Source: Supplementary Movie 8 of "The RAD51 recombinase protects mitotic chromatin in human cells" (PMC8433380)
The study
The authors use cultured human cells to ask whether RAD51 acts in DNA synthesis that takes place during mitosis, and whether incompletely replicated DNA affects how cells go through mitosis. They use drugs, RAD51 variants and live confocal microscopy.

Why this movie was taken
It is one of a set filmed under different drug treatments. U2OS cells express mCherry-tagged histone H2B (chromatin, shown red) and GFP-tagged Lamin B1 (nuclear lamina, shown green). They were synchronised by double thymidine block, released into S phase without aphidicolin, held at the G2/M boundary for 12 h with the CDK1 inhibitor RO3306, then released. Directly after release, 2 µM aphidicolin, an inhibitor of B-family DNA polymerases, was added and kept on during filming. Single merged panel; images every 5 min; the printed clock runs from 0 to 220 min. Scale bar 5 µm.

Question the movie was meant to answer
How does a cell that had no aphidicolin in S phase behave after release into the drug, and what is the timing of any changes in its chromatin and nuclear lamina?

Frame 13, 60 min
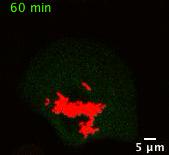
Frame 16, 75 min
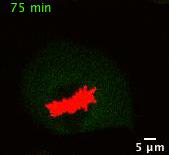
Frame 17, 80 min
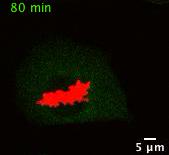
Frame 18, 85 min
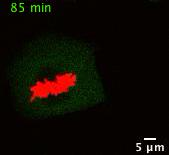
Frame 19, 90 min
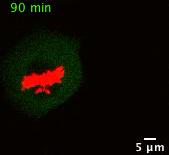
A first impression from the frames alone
Rounding comes late, and anaphase follows it. Seen: at 60 min, well after envelope breakdown, the cell is still spread over roughly 50 by 45 µm with an angular corner. By 100-105 min it is roughly 28 by 36 µm and the haze is brighter, as in a thicker cell. Sisters separate 5-10 min later. One side may be slightly clipped by the field edge. Established: cells usually round up by prometaphase, and flattened cells capture chromosomes poorly and spend longer in mitosis. Inference: slow de-adhesion, perhaps from low CDK1 activity, could contribute to slow congression without any DNA-based signal. The earlier notes treated rounding as incidental.

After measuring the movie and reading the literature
Cell rounds up late, after its chromosomes align
In one drug-treated cell the body stayed widely spread long after the nucleus opened and pulled in fastest only after nearly all visible chromosomes had lined up; one sibling cell, equally spread, lined up its chromosomes quickly and divided while still elongated, so slow rounding is real here but is not shown to cause the slow division.

What these movies cannot test comes first: there is one cell of this condition, no measure of height, no readout of CDK1, and no experiment that changes rounding. Cause is untested.

A cell entering mitosis normally lets go of its substrate and becomes round within minutes. The first reader noticed that this U2OS cell, filmed in aphidicolin, stayed spread long after its nuclear envelope had gone, and that anaphase came soon after it drew in. The pixels confirm this in that 1 cell. The lamin haze outlines about 2000 µm2 at 40 min, 1660 at 60 and 735 at 105, brightening as the area falls; two thresholds agree, and edge clipping comes too late to produce it. Sisters are apart at 110 min.

The causal reading is not supported. By 70-75 min, 95-98% of visible chromatin was on the plate, with the cell still above 1400 µm2; the quickest retraction followed, at 80-95 min. Slower shrinkage did run through congression, and a small piece lay off the plate at 90 min, so the order is not perfectly clean.

Among 5 measurable cells, 1 (Movie 5) was as spread as ours, had a near-complete plate by 25 min, waited over an hour and divided still elongated. Another (Movie 7) formed a plate by 15 min, with a dim stray chromosome to 45 min, then narrowed below 800 µm2 by 115 min without a clean anaphase. So in these cells rounding was neither needed nor enough for anaphase. One count points the other way: the 3 most spread cells were the 3 slowest, and the 2 smaller cells (Movies 4 and 6) the fastest. That split would arise by chance 1 time in 10, and the two slow siblings also had aphidicolin in S phase, so shape and drug are confounded.

There is little delay to explain: mitotic aphidicolin alone was not significantly different from vehicle (Fig. 5d), and 75-80 min lies in the upper part of that distribution.

The paper does not measure cell shape in the text, Fig. 5, Supplementary Fig. 6 and supplements examined. The nearest paper opened, PMC3763371, already reports slowed rounding with slow spindle assembly and misalignment after Ect2 loss; forced flattening prolongs mitosis (PMC7423972), and CDK1 dissolves adhesions through kindlin (PMC9106588). What is left is one cell's time course.

My judgement: a true observation, most likely variation in spreading that ran beside congression (about 60%, inference). The useful remainder is a caution to record footprint when mitotic durations are compared.

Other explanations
1. Slow rounding slows congression in this cell (the reader's view), about 18%. For: forced flattening impairs chromosome capture and prolongs mitosis (PMC7423972); 3 of 3 spread cells were slow and 2 of 2 smaller cells fast; the vehicle cell is 486 µm2 at 15 min and divides at 30-35 min; spread and slow congression overlap at 40-75 min. Against: order of events in 1 cell; Movie 5 aligned within about 10 min of NEBD at similar spread. The vehicle cell began narrow and partly out of frame.
2. Common upstream cause, such as slow CDK1 or Ect2-Rho activity after 12 h RO3306, about 17%. For: CDK1 drives adhesion loss and Ect2 drives rounding. Against: the Movie 4 and 6 cells had the same block and aligned by 15 min (2 of 2). No CDK1 readout.
3. Mitotic aphidicolin slows rounding, about 4%. Slow retraction also occurs in Movie 5 without it; no second cell of this condition.
4. Imaging artefact for the whole effect, about 1%. Two thresholds agree and the fall precedes clipping. The stage-drift check failed, but drift cannot shrink an outline.

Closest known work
Nearest opened: PMC3763371 (passages). HeLa rounding takes 13.6 min, starting about 6 min before NEBD; after Ect2 knockdown 31.1 min, with flatter metaphase cells, slower spindle assembly and alignment defects. Same: slow rounding alongside slow congression. Differs: knockdown, HeLa, population data; here one U2OS cell taking about 60 min. What is left as new: only this one cell's time course and the Movie 5/7 counterexamples, no new principle.
PMC7423972 (passages): review, confined flat cells capture chromosomes poorly and arrest; forced flattening, citing Lancaster 2013 and Dumont and Mitchison 2009 (not opened).
PMC9106588 (passages): CDK1-cyclin B1 kindlin loss drives adhesion disassembly and rounding; kindlin loss also in U2OS; no aphidicolin test in passages read.
PMC6395754 (abstract): CDK1-DIAPH1 cortical tension and checkpoint inactivation. PMC10104879 (abstract): mitotic integrin adhesion. One search for aphidicolin and rounding found no paper linking them.

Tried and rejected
Area-alignment rank correlation (0.93) is not independent evidence: both series trend with time. Background-nucleus drift check failed because the cell entered the window. First Movie 6 outline merged with neighbours; the boxed repeat still includes bits of neighbours, so 826-1171 µm2 is an upper estimate. Movie 9 footprint unmeasurable. The sibling off-plate metric misses small or dim pieces, such as the Movie 7 stray chromosome, so 'aligned' means most chromatin. Movie 7 outlines before about 100 min and Movie 5 outlines at the top edge are cut by the frame, so those areas are lower bounds. Movies 10-12 (U2OS) and 1-3 (HEK293) were not opened; the limit was 5.

